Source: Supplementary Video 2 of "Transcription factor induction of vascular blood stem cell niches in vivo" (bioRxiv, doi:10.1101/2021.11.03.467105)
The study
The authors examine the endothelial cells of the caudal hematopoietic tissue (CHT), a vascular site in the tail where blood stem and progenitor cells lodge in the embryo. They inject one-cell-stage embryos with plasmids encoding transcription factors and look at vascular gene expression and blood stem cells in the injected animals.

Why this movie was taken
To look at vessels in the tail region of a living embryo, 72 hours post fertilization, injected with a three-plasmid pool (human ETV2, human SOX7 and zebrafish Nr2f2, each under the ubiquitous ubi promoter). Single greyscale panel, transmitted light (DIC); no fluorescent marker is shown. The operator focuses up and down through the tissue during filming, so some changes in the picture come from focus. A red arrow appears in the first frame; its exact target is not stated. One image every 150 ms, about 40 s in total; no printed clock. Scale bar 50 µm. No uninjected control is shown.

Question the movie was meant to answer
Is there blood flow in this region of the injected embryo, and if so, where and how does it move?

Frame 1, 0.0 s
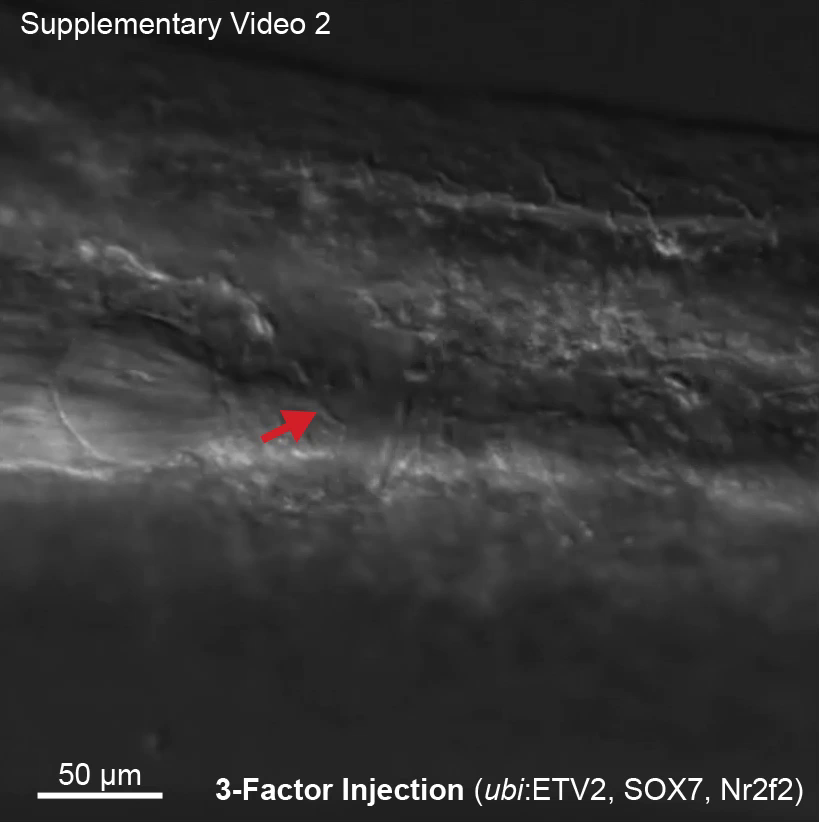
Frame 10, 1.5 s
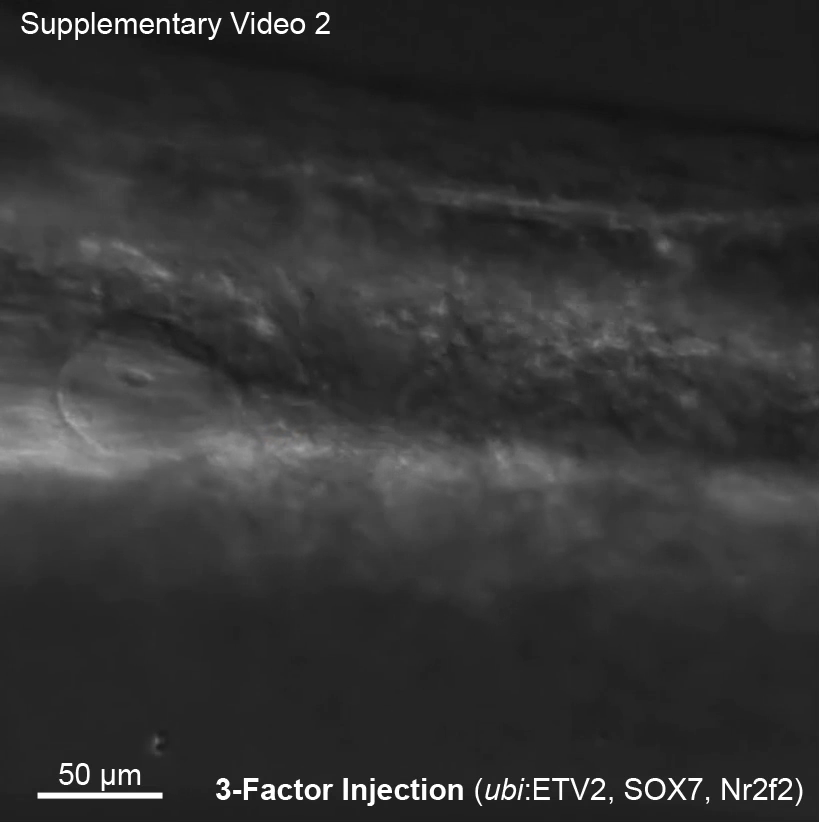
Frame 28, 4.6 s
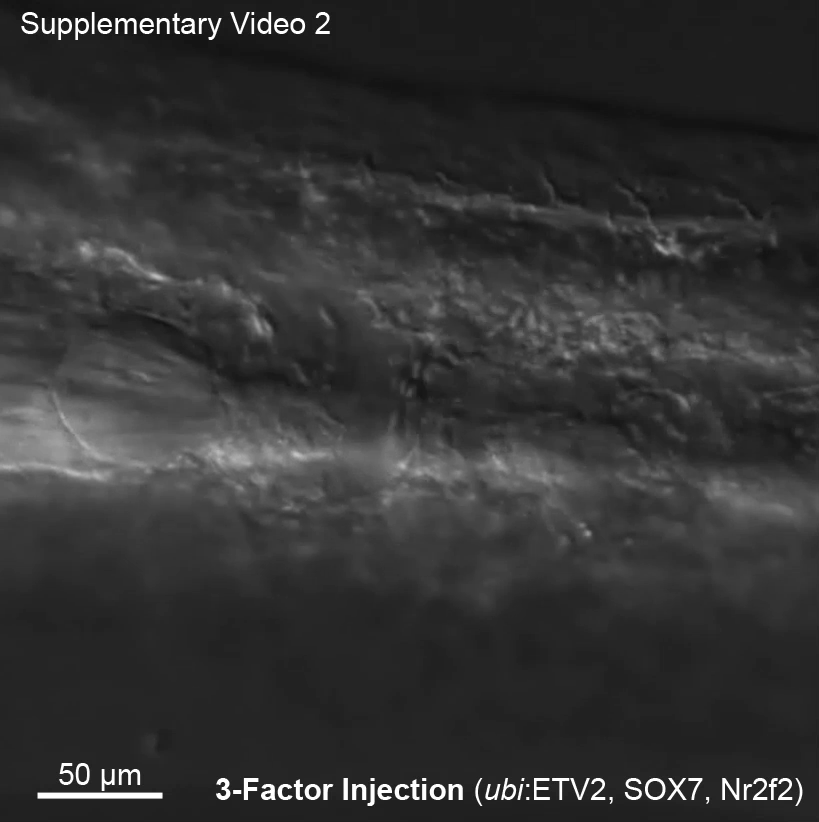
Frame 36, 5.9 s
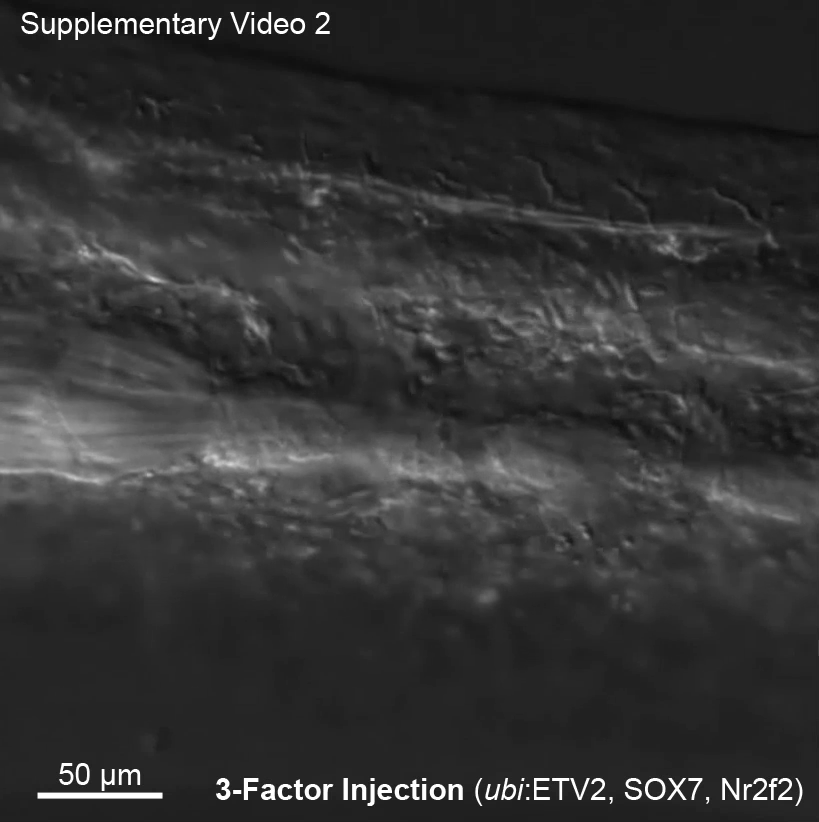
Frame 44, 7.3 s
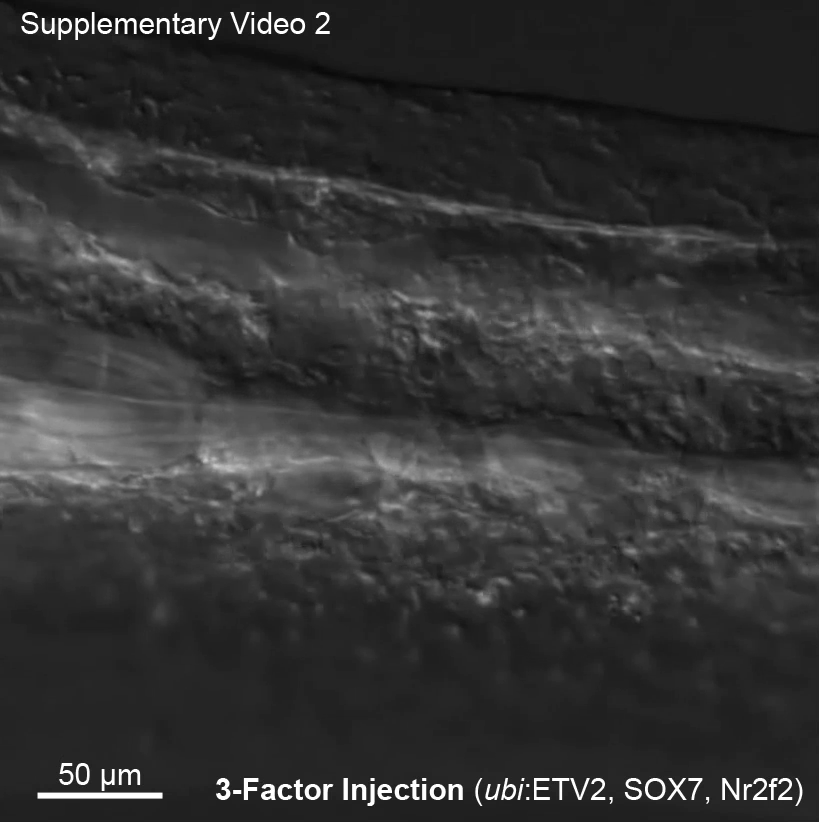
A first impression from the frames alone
Recognisable muscle seems to stop at a rounded end, and the blood-carrying tissue lies where the next muscle segments would be expected. Seen: at shallow focus (0 to 6 s, 22 to 31 s) a smooth compartment with lengthwise streaks and a curved septum ends in a rounded edge. Tailward of it the notochord flank shows granular bodies, moving red cells and a dark surround, with no clear fibres or chevron septa at that level. Established: three-day tail muscle normally forms serial chevrons over the notochord, and forced ETV2 expression in zebrafish can turn fast muscle toward endothelium. Inference: the perfused patch may have replaced or displaced muscle rather than squeezing between intact segments, so converted muscle precursors could be one cell source. The notes treat the muscle only as a landmark. A local malformation, tail tapering, or fibres oriented so that they lose contrast could give the same picture.

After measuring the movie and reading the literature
Muscle texture stops where blood-carrying tissue begins
In one injected zebrafish tail, striped muscle beside the notochord gives way at a rounded edge to granular, blood-carrying tissue at the same shallow depth, but with no muscle label, and with an uninjected tail in the paper whose muscle segments also fade tailward, it cannot be told whether muscle was lost or why.

What cannot be settled comes first. This is one embryo, one flank and one patch, with no muscle label, no opposite flank and no uninjected tail filmed the same way. The one uninjected tail in the paper with transmitted light also loses visible chevrons tailward, so fading alone is not evidence of loss.

By three days, zebrafish tail muscle normally lies in chevron segments over both sides of the notochord (established). Here the headward end of the field shows a smooth compartment with lengthwise streaks and a curved septum, ending in a rounded, oblique edge about 56 µm further tailward. At shallow focus, lengthwise texture over the lower half of the notochord drops from 0.55-0.61 to 0.21 or less in 6 of 7 tailward bins; the seventh is 0.46, and in the settled plane the drop is weak. The same index is patchy in sound muscle in Video 4, so I do not lean on it alone.

Depth is the firmer result. The operator swept focus down and back. On both passes the muscle's rounded edge, the granular bodies and all four ectopic flow limbs came into focus at the same shallow level (1.1-4.3 on a drift scale), far from the axial flow and a notochord vacuole wall (13.0-13.8). The vessels are therefore not deep to the muscle layer. The septum itself gave conflicting depths and is not used.

The first reader's wording needs two corrections. A thin streaked strip continues beneath the notochord with three steps present in all four planes, though comparison strips show up to two, so preserved segmentation is a suggestion only. And granular tissue also covers the dorsal part of the notochord headward, making the border oblique.

Real local loss or thinning is about an even bet. The cause is untested: progenitor conversion, death or malformation would look alike. Conversion is not a new idea. The preprint concludes it, and Etv2 alone was shown to turn fast muscle into perfused vessels (PMC3708712). Counter-examples exist: Video 4 and several panels of Extended Data Fig. 7a show ectopic cells with segmented muscle still visible.

What is left as new is small: a DIC view of one flank in which muscle texture is lacking where a perfused patch lies, not described in the passages and figures I read. I give 13% to regional replacement of muscle by reprogrammed vascular tissue. A muscle reporter with kdrl, counting segments beside and opposite patches in injected and sibling tails, would decide it.

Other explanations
These overall shares add to 100 with the 50 for real loss (any cause). (1) Contrast or focus: muscle present but unseen, about 20%. For: single DIC shear direction, index patchy in sound muscle, weak drop in the settled plane. Against: streaks visible headward in the same frames; granular bodies sharp at that depth on both passes. (2) Normal tailward tapering, about 15%. For: control tail in Extended Data Fig. 7a loses visible chevrons tailward. Against: an abrupt rounded edge within one segment, and granular bodies in the space; but the control is one low-resolution plane. (3) Displacement of intact fibres by a vascular or blood-cell mass, about 15%. For: rounded oblique end. Against: no bent or crowded fibres beside it. Within real loss: local malformation or death of mosaically injected cells is at least as likely as conversion; the Video 5 legend mentions a GFP+ cell dying or fragmenting; no dying cells were scored here.

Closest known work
Nearest opened: PMC3708712 (opened by keyword passages). Same: Etv2 makes fast muscle turn into perfused vessels, with muscle genes falling and reduced or no fast myosin in some converted cells. Differs: Etv2 alone, heat shock, lineage-traced, no regional flank gap described in the passages read. Left as new: only an unlabelled DIC picture of one flank where muscle texture is lacking at a perfused patch. Source preprint 10.1101/2021.11.03.467105 opened. Seen as search openings only, not opened: PMC7271194 (etv2-deficient progenitors become muscle), PMC10495111 (dermomyotome-derived endothelium). Searches: checks.

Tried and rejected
Claim that serial segmentation is clearly preserved: weakened, 3 persistent steps against 2, 1, 1, 0 in comparison strips, and the 349 px step dropped. Fibre index as a stand-alone muscle detector: rejected. Depth of the curved septum: two passes disagree. Registration to Fig. 4b: vessels ~121 µm apart in the movie, ~150-160 µm in the figure; no match claimed. Depth in µm: no z step given. Videos 1, 3, 8, 9: no muscle contrast.

